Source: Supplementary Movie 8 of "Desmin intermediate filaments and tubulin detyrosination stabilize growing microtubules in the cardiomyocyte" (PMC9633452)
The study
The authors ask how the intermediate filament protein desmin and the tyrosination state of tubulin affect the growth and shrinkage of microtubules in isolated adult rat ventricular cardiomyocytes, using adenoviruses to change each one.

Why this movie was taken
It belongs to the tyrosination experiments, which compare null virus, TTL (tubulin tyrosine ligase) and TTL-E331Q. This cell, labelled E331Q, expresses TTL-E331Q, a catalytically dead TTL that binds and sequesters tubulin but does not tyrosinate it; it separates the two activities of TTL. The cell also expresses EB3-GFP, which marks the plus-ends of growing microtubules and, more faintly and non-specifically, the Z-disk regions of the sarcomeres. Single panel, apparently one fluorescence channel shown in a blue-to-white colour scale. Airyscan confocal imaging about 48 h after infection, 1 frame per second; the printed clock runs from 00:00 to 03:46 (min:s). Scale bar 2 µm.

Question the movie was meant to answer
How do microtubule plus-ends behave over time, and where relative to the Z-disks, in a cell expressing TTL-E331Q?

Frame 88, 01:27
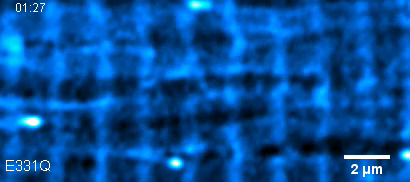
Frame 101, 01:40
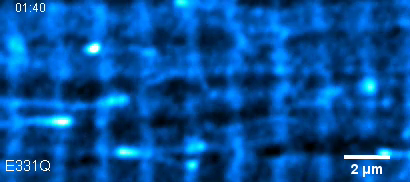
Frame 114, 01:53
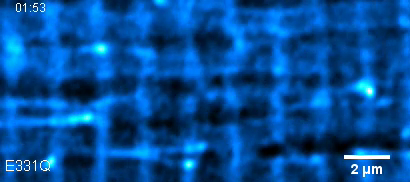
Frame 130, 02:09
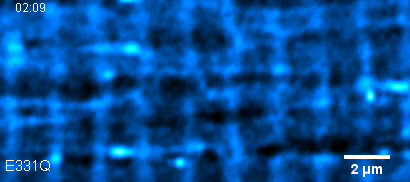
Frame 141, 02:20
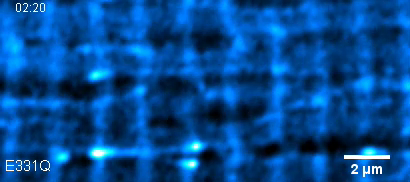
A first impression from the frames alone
Z-disk ratchet: successive restarts on one track, with the restart site moving forward one sarcomere. Seen: the end on this track loses its cap short of the next Z-disk twice (about 01:23 and 01:49). Both times a cap relights roughly 0.4 µm or less from the Z-disk behind (about 01:33 and 02:00). On the third run it passes the Z-disk it had failed to reach, grows to the one after, loses its cap at about 02:50, and draws back. The new cap at about 03:07 lies at the more advanced Z-disk. Inference: each Z-disk crossed may become the new fallback point, so repeated catastrophe still gives net sarcomere-by-sarcomere extension. The notes list these events separately and do not propose an advancing restart point. Known: desmin at the Z-disk is thought to stabilise microtubules. Caveats: an unlabelled lattice allows a second microtubule on the same track, and another track here (03:13-03:21) shrank to a Z-disk and vanished, so any ratchet is not absolute.

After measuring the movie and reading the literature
Microtubule regrowth point advances once between Z-disks
In a heart muscle cell, one microtubule end shrank and regrew three times, and only its third regrowth began further forward, by about half a sarcomere, which ordinary shrinking and regrowing can explain without any ratchet.

What cannot be tested comes first. A ratchet needs many lattice-labelled tracks, with each rescue compared with the last Z-disk crossed and a desmin-depletion control. These movies give one leftward chain with three rescues and one usable comparison chain with five, both in one cell.

The events are real. On the lower lengthwise track, an EB3-capped end growing left dies twice near x 110, short of the Z-disk at x 100. Each time the faint lattice signal draws back and a cap relights at x 135-136, ahead of the Z-disk at x 145. The third run crosses Z100, reaches the Z-disk at x 56, loses its cap and shrinks back; the cap relights at x 109-114. Drift and repeated frames do not explain this.

The description needs correcting. The third cap relit on the rear side of Z100, 0.15 µm behind by lattice edge or 0.53 µm by cap peak. The site advanced in one of two steps, by about half a sarcomere rather than one. By cap peak none of the three rescues lies on the Z band; by edge, one does.

The ratchet is not needed. Because the third shrinkage began further forward, a rescue with no memory would fall ahead of the old site about nine times in ten, although that estimate uses the same three events. On the rightward track below, three of five restarts fell 0.45-1.6 µm behind a Z-disk already crossed, and the order goes forward and back.

Some results go the other way. All three leftward restarts lie near or ahead of the furthest crossed Z-disk; one rightward restart lies ahead of its Z-disk; and the TTL chains do not decide the matter, since one never clearly crossed the next Z-disk and another moved forward before a later, doubtful retreat. Control, scramble and desmin-knockdown movies had no clean chain. So a loose, fallible ratchet is not excluded; I give it 5%.

A second microtubule could supply a restart, since other caps share the bundle, but lattice loss before the fourth run favours a single one. That is inference.

The authors already state that these microtubules grow from Z-disk to Z-disk and, after catastrophe, shrink to a previous Z-disk where rescue is likelier, and that desmin loss removes those rescues. Intermediate filaments also promote rescue in vitro. What remains new is one forward step in a sequence, too little for a finding.

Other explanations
1. True Z-disk ratchet: about 5%. For: one forward step; 3 of 3 leftward restarts near or ahead of the furthest crossed Z-disk; 1 rightward restart ahead of Z190. Against: half-sarcomere step; 3 of 5 rightward restarts fall well behind a Z-disk already crossed. Reaching and losing Z56 does not count against it, since Z56 was not clearly crossed.
2. A second microtubule on the same bundle gives one of the restarts: about 10%. For: other caps run here at the same time (leftward at x 160-195, frames 160-205; opposite polarity in frames 0-75); residual lattice at x 110-132. Against: lattice retraction joins each loss to its restart and falls near background at x 66-88 before run 4.
3. Fixed rescue sites on the lattice (GTP islands, damage, crossings): about 10%. For: rescues 1 and 2 within 1 px. Against: n=2; rescue 3 at a new place. No marker, so it cannot be separated from Z-linked desmin.
4. Drift, focus or display artefact: below 1%.

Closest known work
Nearest: PMC9633452 (source, opened). Same cells; reports fallback to a previous Z-disk, rescue there, and iterative Z-to-Z growth. Left as new: only the ordering of successive restarts on one track, with one forward step in two.
PMC8213705 (opened at rescue passages): vimentin suppresses catastrophe and promotes rescue in vitro; no sarcomeres or positions.
PMC3260198 (opened at the abstract passage): GTP-analogue islands induce rescues in vitro; no advancing site.
PMC7280784 (search result only): CLASP repair and rescue.
The earlier cardiomyocyte report cited as ref 13 for the same spatial bias was not found by search, so not read.

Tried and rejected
Artefacts: frame duplication, jumps, drift rejected. Z-subtracted lattice kymographs on both tracks: retraction seen; extra microtubules not excluded. Two rescue estimators disagree by about 0.3-0.4 µm on Z offset but agree on half a sarcomere of advance; the step fit near x 103 may be pulled by the Z100 band.
TTL chains, dropped as evidence against the ratchet: at y 74-92 the end came near Z120 (x about 115-118) but did not clearly cross it before restarting at about 85, as a ratchet would also predict; at y 100-115 restarts move from about 196-206 forward to about 245 by frame 125-161, then a cap appears at about 201-204 at frame 229, but signals are weak and the last may be another microtubule. The forward part of that chain goes with a ratchet, the last part against.
Restarts in comparison tracks were read by eye from kymographs, not blinded.

